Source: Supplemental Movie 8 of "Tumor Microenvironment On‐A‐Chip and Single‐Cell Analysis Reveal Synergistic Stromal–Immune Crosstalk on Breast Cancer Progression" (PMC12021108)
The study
The authors build a 3D microfluidic model with a tumour region (Sum159 triple-negative breast cancer cells in collagen I/Matrigel) next to a stroma region (collagen I) that can hold patient-derived cancer-associated fibroblasts (CAFs), macrophages differentiated from THP-1 monocytes, both, or neither. They compare how the cells behave in each combination.

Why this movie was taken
It is part of the live tracking of each cell type, and follows macrophages in the triculture (cancer cells, CAFs and macrophages together). Sum159 cells express mCherry (red); CAFs and macrophages are unlabelled and seen only in the grey transmitted-light image. Single panel, 10x objective, started after about 48 h of culture. Numbered coloured dots and lines (1 to 7) are manual tracks added by the authors, not fluorescence. One frame every 45 min; printed clock in h:min, 00:00 to 16:30. Scale bar 50 µm.

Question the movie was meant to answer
How do macrophages move through the 3D stroma when cancer cells and CAFs are both present, in speed, invasion and direction?

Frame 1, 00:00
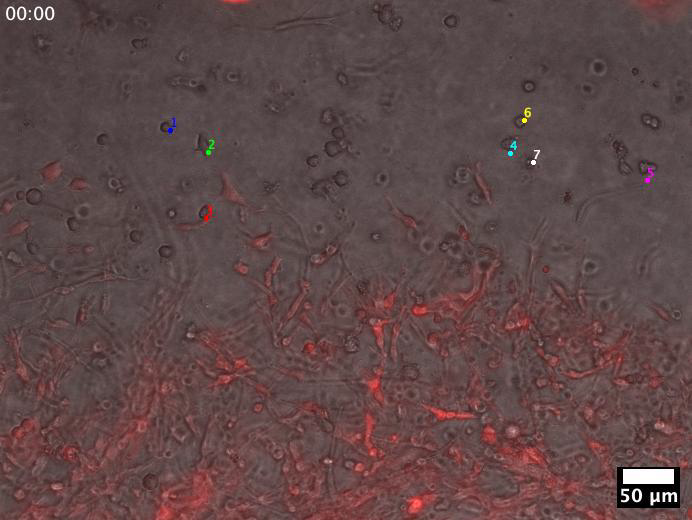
Two compartments meet here. Sum159 cells fill a collagen/Matrigel tumour region and face a collagen I stroma seeded with fibroblasts and macrophages. After about 48 h of culture the boundary is already being breached. mCherry-positive cells are crowded on the tumour side, and beyond them spindle-shaped single cells reach into the stroma, the form expected of mesenchymal, triple-negative cells moving individually through fibres.

Long, thin unlabelled cells among and ahead of them are probably CAFs, which in other systems pull on, align and degrade collagen, opening paths for cancer cells. The compact, rounded unlabelled cells about 10–15 µm across, single or in small clusters, are probably THP-1-derived macrophages. Without a marker, shape is the only guide, and a rounded CAF or dying cell could look similar.

Macrophages in 3D matrix can squeeze through pores with little adhesion or adhere and digest a path, depending on matrix density [PMC6167950]. In other breast tumour models, tumour-derived CSF-1 signals to macrophages [PMC5894135], CCR2 signalling recruits monocytes, and fibroblast CXCL12 attracts motile macrophages [PMC5946803]. The tracks will test whether such cues bias movement toward the tumour or only raise motility.

At this starting point six tracked cells lie in sparse stroma, mostly 100 µm or more from the dense tumour, while cell 3 already sits beside an mCherry-positive cell. Most are rounded with no obvious polarity; cell 2 is tapered, but one frame cannot show whether it is migrating or in which direction.

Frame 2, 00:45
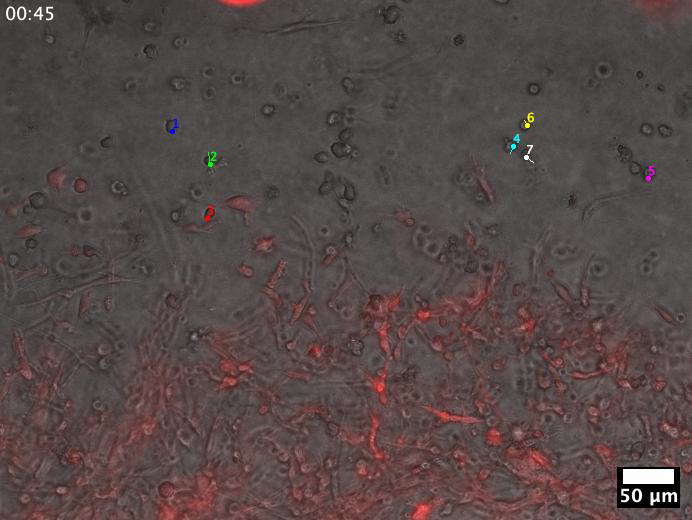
The macrophages have begun to move, but slowly and without a shared direction. Cell 2 steps roughly 10 µm toward the tumour, while cells 4 and 7 shift a similar distance mostly away from it. Cells 1, 3 and 5 barely leave their places, and cell 6's small step is comparable to the few-micrometre drift of the whole field. Neighbouring cells sharing much the same surroundings thus move in opposing directions, which looks more like local probing of the matrix than a common response to an attractant gradient, though one interval cannot settle that.

Cell 2, tapered at the start, now has an irregular outline with short projections, so it is probably using actin-driven protrusions to grip or explore fibres.

The nearby mCherry-positive spindle shortens and turns sideways, and another cancer cell rounds up, showing that the invading tumour cells are remodelling too. Rounding could be retraction or early division.

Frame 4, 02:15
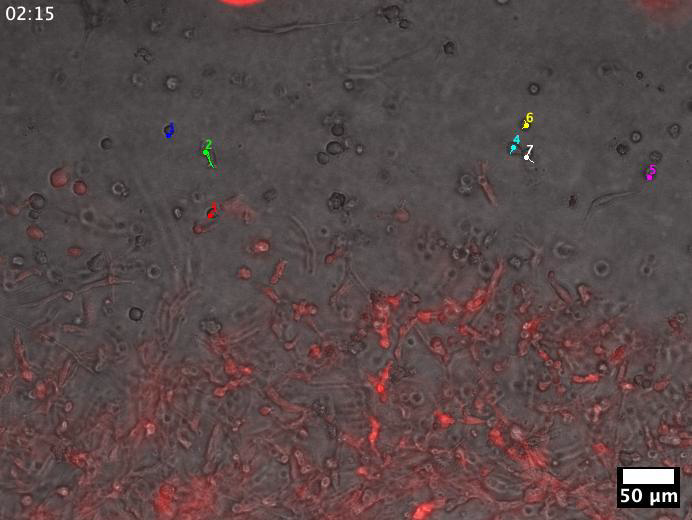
The macrophages are moving back and forth in the stroma rather than travelling, so the last 90 minutes yield almost no net displacement. Cell 2 takes a small further step toward the tumour, then reverses about 15 µm and ends near where it began, so its earlier approach was not the start of directed invasion. Cell 7 moves roughly 10 µm and comes back, while the others shift only a few micrometres. This suggests protrusions that grip fibres briefly and then release or are pulled back, perhaps because collagen pores confine the cell. A strong, stable attractant gradient should bias the steps, and none is evident yet.

Untracked rounded cells between the two groups gather into a tight clump, by contact or by overlapping in depth.

In the tumour, several mCherry-positive spindles shorten and a continuous strand opens a gap, probably through retraction, while the chain leading into the stroma holds its position.

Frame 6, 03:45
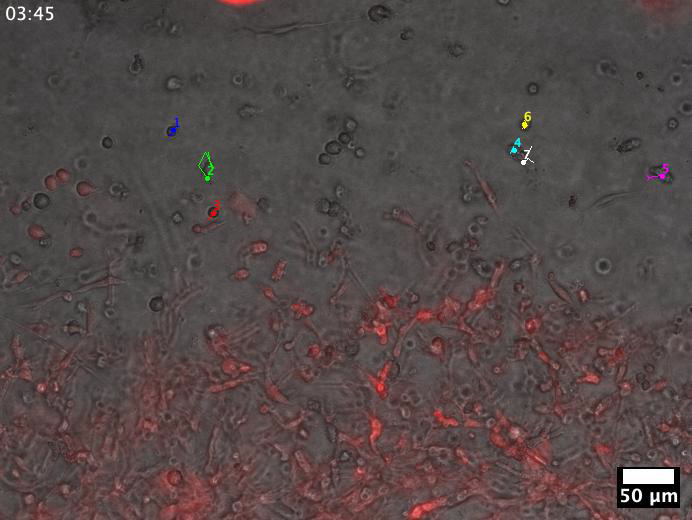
The macrophages now behave differently from one another. Cell 2 takes two consecutive steps of about 15 µm, zigzagging to a net gain of roughly 25 µm toward the tumour, so it can move persistently and is not simply trapped in a pore. Cell 5 makes one step of about 10 µm parallel to the boundary, then stops. Cells 1, 3, 4, 6 and 7 shift only a few micrometres. A shared gradient could pull on cell 2, but with its neighbours idle, a random run or a locally open fibre path fits as well. The untracked clump loosens again, so those contacts were probably brief.

The cancer cells are changing too. The isolated mCherry-positive spindle near cells 4 and 7 lengthens, its thin tip probing further into the stroma, and a rounded cell at the front elongates again. Among the rounded cancer cells left of cell 3, one large cell is replaced by two smaller adjacent ones in the last 45 minutes, probably a division.

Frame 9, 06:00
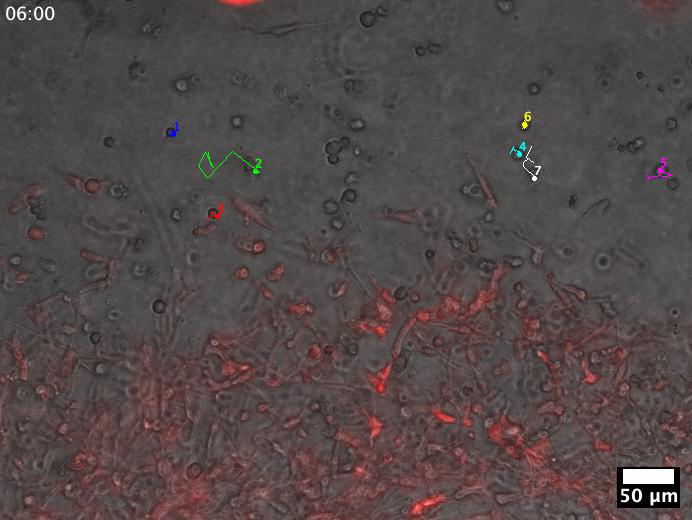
Cell 2 switches from short probing to a fast run, then stops. It makes two successive steps of roughly 35 µm, the largest so far, first obliquely away from the tumour and then back toward it, before almost halting in the last 45 minutes. The result is about 50 µm along the boundary, with its earlier gain toward the tumour partly lost. This run-and-pause pattern fits a motile macrophage following locally open collagen paths better than steady chemotaxis.

Cell 7 steps about 15 µm toward the tumour, then pauses. Cell 5 moves out and returns, while cells 1, 3, 4 and 6 shift only a few micrometres. One approach does not establish a shared bias.

Around them, the broad mCherry-positive cell beside cell 3 narrows into a spindle. Further left, the two small cells left by the earlier split both elongate within one interval and then move apart, which strengthens the reading of division followed by daughters regaining matrix adhesion. Untracked, unlabelled round cells appear against mCherry-positive cells at the tumour edge. They could be macrophages making contact, or cells entering focus from another depth.

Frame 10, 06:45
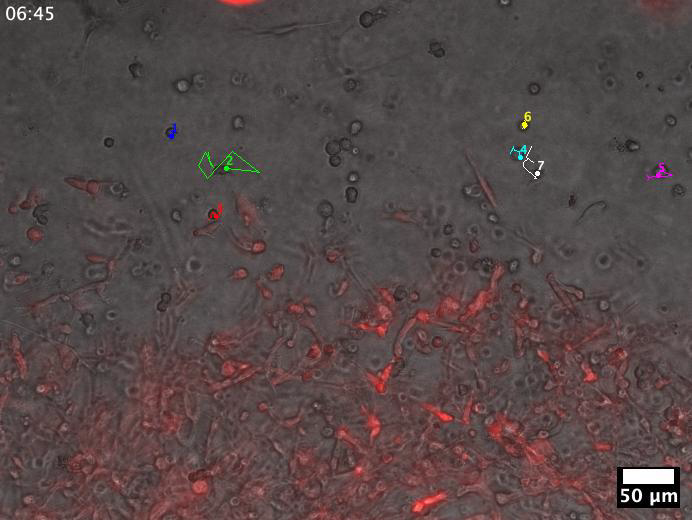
Cell 2 starts moving again after its pause but turns back on itself, so its speed does not become directed travel. It covers about 30 µm in 45 minutes, nearly parallel to the boundary, and ends only about 20 µm from where its track began. Returning toward ground it had recently crossed could mean reusing an opened collagen path, but the fibres are not resolved and random reversal fits as well. Either way, this further weakens the case for steady chemotaxis. Cell 7 adds no further approach to the tumour, and the other tracked cells shift only a few micrometres.

Untracked rounded cells far out in the stroma draw together into a pair, while two nearer the boundary separate, so contacts still form and break. At the tip of the mCherry-positive strand, unlabelled cells stay put, one looking rounder and another clump more granular. That persistence makes lasting contact more plausible, though depth overlap remains possible. The spindle beside cell 3 shortens and broadens again, probably a reversible change in adhesion.

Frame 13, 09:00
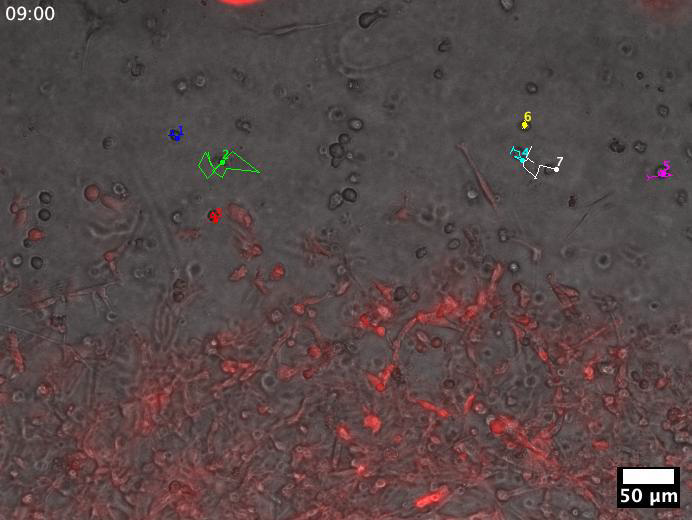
Cell 2 loses its speed and returns to local searching, while cell 7 takes a short directed run, so high motility seems to be a temporary state of individual macrophages. Cell 2 makes three steps of about 10 µm, curving around ground it has already covered, for a net shift under 10 µm. Cell 7 undoes part of its earlier approach, then travels parallel to the boundary, ending roughly 20 µm away. Cells 1, 3, 4, 5 and 6 move only a few micrometres. A tumour-wide attractant should turn the active cells inward, and it still does not.

The mCherry-positive neighbour of cell 3 shrinks to a faint patch about 20 µm off, probably by withdrawing or leaving focus, while cell 3 stays put; their proximity did not couple their movement. Untracked round cells near the boundary join into a pair, another probably brief contact.

Inside the tumour, a few bright cancer cells become rounder, which could mean lost adhesion or early division, while the long mCherry-positive strand holds its place.

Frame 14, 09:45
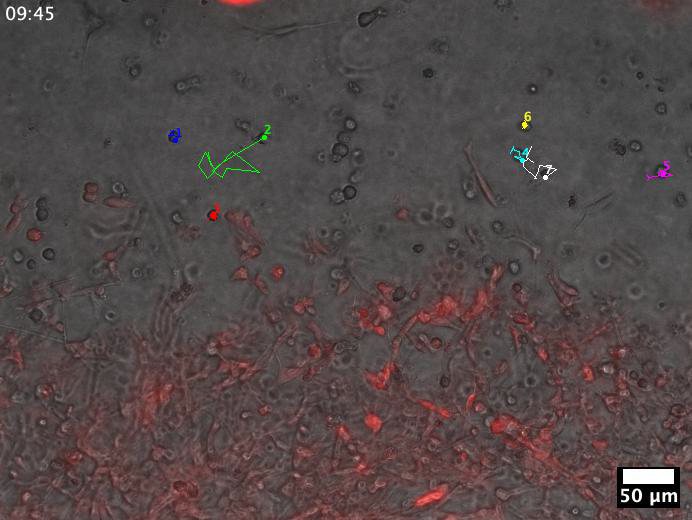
Cell 2 switches back into fast migration, and this time it heads away from the tumour. It covers almost 50 µm in 45 minutes, its longest step so far (at least 1 µm/min), moving obliquely along the boundary and about 25 µm deeper into the stroma, onto ground it had not yet visited. Its slow phase was therefore a pause, and the run argues against a dominant pull from the cancer cells. It stops close to an untracked rounded cell that was already there and has not moved; with cell 2's old place now empty, the link between the two positions is credible. A local cue from that cell, or an open collagen path, is possible.

Cell 7 turns back about 15 µm, partly toward the tumour, so its run did not persist. The other five barely move. Two untracked rounded cells further out now form a dumbbell-shaped pair, probably in contact.

The cancer cells are proliferating as well as moving. Left of cell 3, a large round mCherry-positive cell is replaced by two smaller ones pressed together, most likely a division, and the cell next to it narrows into a spindle. The main strand stays anchored, and a rounded unlabelled cell remains beside its stromal tip, consistent with lasting contact.

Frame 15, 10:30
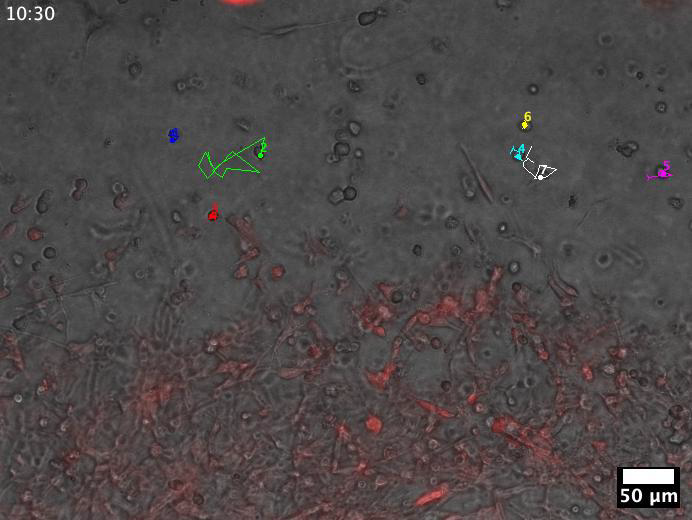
Cell 2 ends its fast run after a single interval and turns sharply back toward the tumour, but covers only about 15–20 µm, less than half its previous step. The 25 µm it had gained into the stroma is mostly lost, so its outward run was no more persistent than its earlier approaches. A weak inward cue is possible, though repeated reversals still fit local searching better. Cells 4 and 7 shift about 5 µm, and cells 1, 3, 5 and 6 hardly move.

Untracked round cells keep touching one another: a pair near cell 5 draws into a tighter clump, while another pair at the tumour front stays joined. Inside a cell-poor gap in the tumour, an unlabelled round cell sits at the end of a thin line that was already there, so it may be resting against a CAF process or a fibre rather than extending one.

The recently divided cancer cell left of cell 3 remains a two-lobed pair. The mCherry-positive strand and its rounded unlabelled neighbour stay in place. mCherry is weaker across the field, so this dimming probably reflects focus or illumination rather than cancer-cell loss.

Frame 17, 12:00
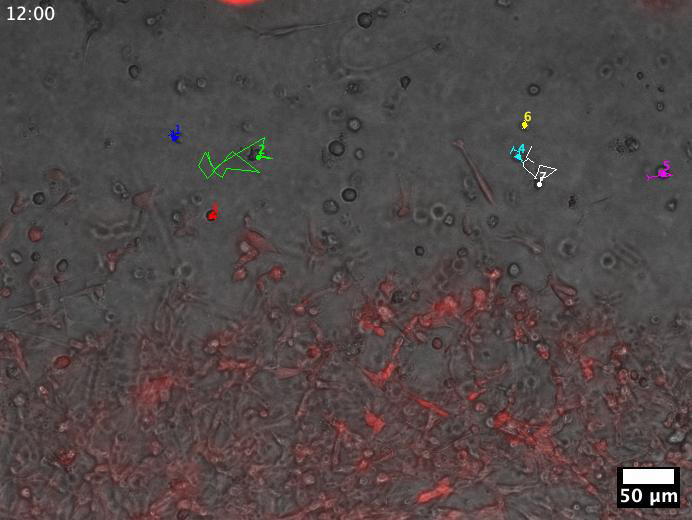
The macrophages fall back to low-amplitude searching, and cell 2's turn toward the tumour does not continue. It steps about 10 µm along the boundary and then returns a similar distance, leaving almost no net displacement, so the previous inward step looks like part of back-and-forth motion. Cell 4 also moves about 5 µm and comes back. Cell 7 edges roughly 5–7 µm toward the tumour, too little to establish attraction, and cells 1, 3, 5 and 6 nearly stay put. Short-lived protrusion and grip, or confinement by collagen, could explain this.

The untracked pair near the boundary separates and the clump above it loosens, again favouring brief contacts; a focus shift makes apparent new arrivals unreliable.

The cancer cells are now the more mobile population. The broad mCherry-positive cell that lay beside cell 3 spreads into a triangle while moving roughly 15 µm toward the tumour, and left of cell 3 another slides about 20 µm along the front. Beyond it the two halves of the divided cell part, one as a thin spindle and one as a compact cell, which supports a completed division. The strand's tip thins to a stalk with a rounded end, perhaps partly retracting, while its unlabelled neighbour stays close by.

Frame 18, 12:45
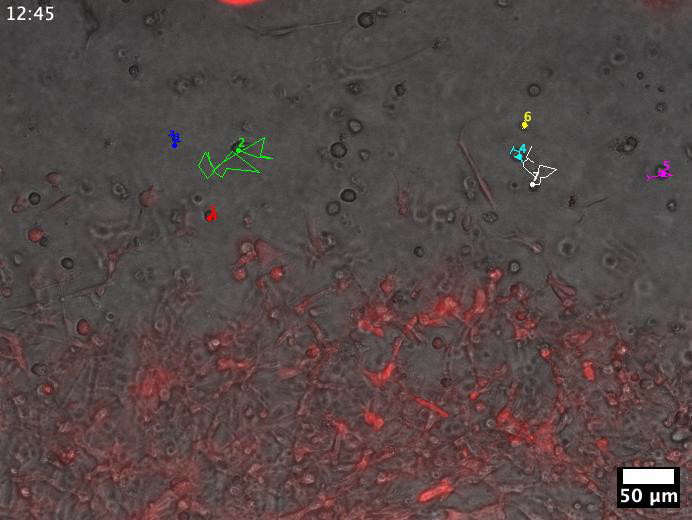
Cell 2 speeds up again, but it travels back over ground it has already covered instead of heading for the tumour. It moves about 20 µm in 45 minutes, almost parallel to the boundary and slightly away from the cancer cells, returning to the middle of its own track. Reusing a path it has opened in the collagen is possible, though random reversal fits as well.

Cell 1, almost stationary until now, shifts roughly 8 µm toward the tumour, and cell 7 slides a similar distance along the boundary. Cells 3 to 6 hardly move. With directions this mixed, there is still no sign of a shared attractant bias.

The triangular mCherry-positive cell right of cell 3 keeps moving, about 15 µm further along and toward the tumour, while staying broad. A cancer cell at the front is thus displacing itself tumourward while macrophage 3, once beside it, stays put, so proximity did not make them travel together. Left of cell 3, the cell that had slid along the front draws in and becomes rounder. In the main strand the stalked tip and its unlabelled neighbour persist, weakening the earlier idea that the tip was retracting.

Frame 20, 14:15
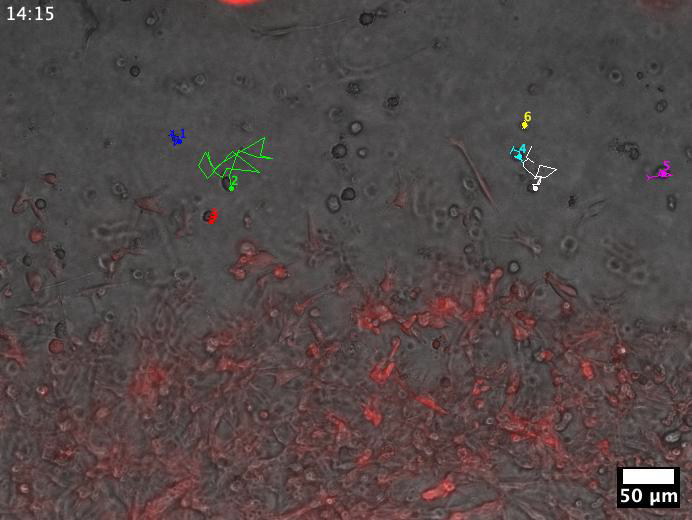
Cell 2 now advances on the tumour in two consecutive steps, roughly 25 µm and then 10–15 µm. It ends nearer the cancer cells than anywhere on its earlier path, its most sustained inward movement so far. The return over old ground thus gave way to an inward run. A local cue is possible, from tumour cells or from cell 3, now about 35 µm away, but slowing in the second step and the lack of company keep random searching plausible. Cell 7 shifts about 4 µm inward, cell 1 loses most of its recent gain, and cells 3–6 hardly move.

Two untracked round cells near the boundary draw together, another probable contact.

The faint mCherry-positive cell left of cell 3 spreads into a pointed shape, probably regaining adhesion. The strand's tip broadens, then lengthens beside its unlabelled neighbour. At the strand's tumour-side end a curved arm comes apart, leaving a gap of roughly 10 µm, probably as its cells retract from each other. In the cell-poor area beside it, a faintly mCherry-positive round cell shrinks and turns granular, which could be early death or a change of shape.

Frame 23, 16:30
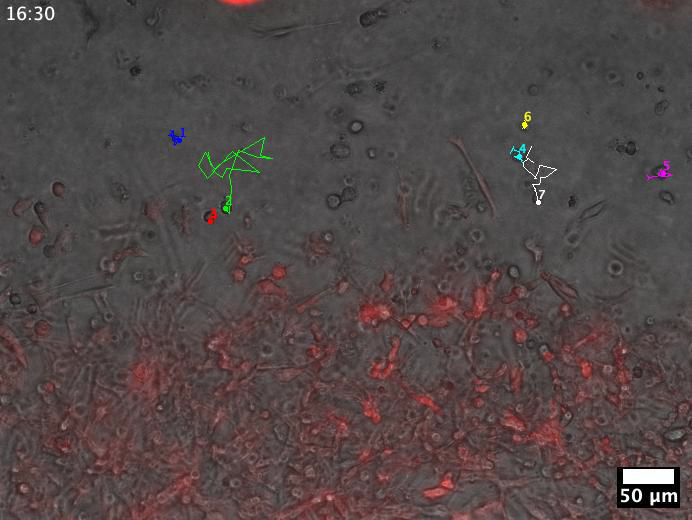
Cell 2 keeps its inward heading and then stops close to cell 3, so a macrophage that mostly searched at random can hold a direction for a few hours. It moves about 10 and then 15 µm toward the tumour, with its dark body elongated along its path at first, as expected of a polarised cell. Its leading end comes nearest to cell 3 at 15:45; it then rounds up and backs off about 5 µm, leaving a narrow space of several micrometres. A brief touch is possible, but contact is not resolved. Attraction to cell 3, a tumour cue or an open collagen path could each explain the approach.

Cell 7 pauses, then steps about 11 µm inward. With both active cells finishing close to their nearest approach, a weak or late inward bias is more plausible than I judged earlier, though two cells cannot establish it. Cell 1 goes out roughly 10 µm and returns, and cells 3–6 stay nearly still, so motility remains very uneven and no tracked macrophage enters the dense tumour.

At the front, the broad mCherry-positive cell that began beside cell 3 moves roughly 30 µm further toward the tumour, while another lengthens into a thin spindle. Near the left end of the front, a round cancer cell becomes two adjacent ones at 15:45, probably another division.

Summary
Sum159 cells invade a collagen stroma that also holds CAFs and macrophages. In such systems macrophages advance by protrusion, grip and release, biased by local cues. Here motility is very uneven. Until 03:45 most tracked cells only probe, moving a few micrometres. Cell 2 then alternates runs with pauses: steps of about 35 µm by 06:00, local searching until 09:00, nearly 50 µm at 09:45, then reversals until 12:45. From then to about 15:45 it moves toward the tumour, and at 16:30 it sits close to cell 3, about 55 µm from its start. Cell 7 shows weaker runs and ends nearly 40 µm closer to the tumour. Cells 1, 3, 4, 5 and 6 end within about 15 µm of where they began. No tracked macrophage enters the dense tumour. Meanwhile single mCherry-positive cells at the front round up, respread and elongate, and three divide (seen at 03:45, 09:45 and 15:45). One that starts beside macrophage 3 travels roughly 90 µm, mostly back toward the tumour after 08:15. The dense tumour edge itself stays within a few micrometres.

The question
Partly answered. In this triculture most tracked macrophages are slow, averaging about 1–5 µm/h over five cells and 9 µm/h for cell 7. Cell 2 averages roughly 20–25 µm/h and peaks near 65 µm/h (09:45), but most of its path is spent doubling back: its net displacement is only about 15% of the distance travelled. Directions are mixed through 12:00; by 16:30 both active cells have moved inward, so a weak or late bias is possible. Invasion of the tumour is not seen. The tracks at 03:45, 09:00, 12:00 and 16:30 show this best. In the paper's macrophage movie without CAFs, motility is also very uneven, with some cells nearly still and one wandering about 100 µm toward the stroma, so CAFs are not needed for the unevenness. With seven hand-picked, unlabelled cells per movie, a CAF effect on speed or direction cannot be judged.

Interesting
1. Neighbouring macrophages differ sharply: cell 7 moves while 4 and 6, nearby, hardly do. This could reflect differentiation state, viability or local pore size. The difference is clear, its cause unknown. Labelled macrophages with a viability dye, polarisation markers and collagen reflectance imaging would test it.

2. Cell 2 stops within several micrometres of cell 3 at the end, and untracked round cells repeatedly pair and separate. Macrophages may attract or briefly hold one another. Confidence is low, since contact is not resolved, pairing may be depth overlap and the movie ends there. Confocal stacks, longer imaging and chemokine-receptor blockade would help.

3. The isolated mCherry-positive spindle near cells 4 and 7 roughly doubles in length, from about 40 to 85 µm, extending mainly into the stroma, while other front cells round, divide or move back toward the tumour. Stable grip on aligned fibres could separate these behaviours. The elongation is fairly certain, though focus or an overlying CAF may exaggerate it; the mechanism is a guess. Fibre imaging with integrin, ROCK or MMP inhibition would test it.

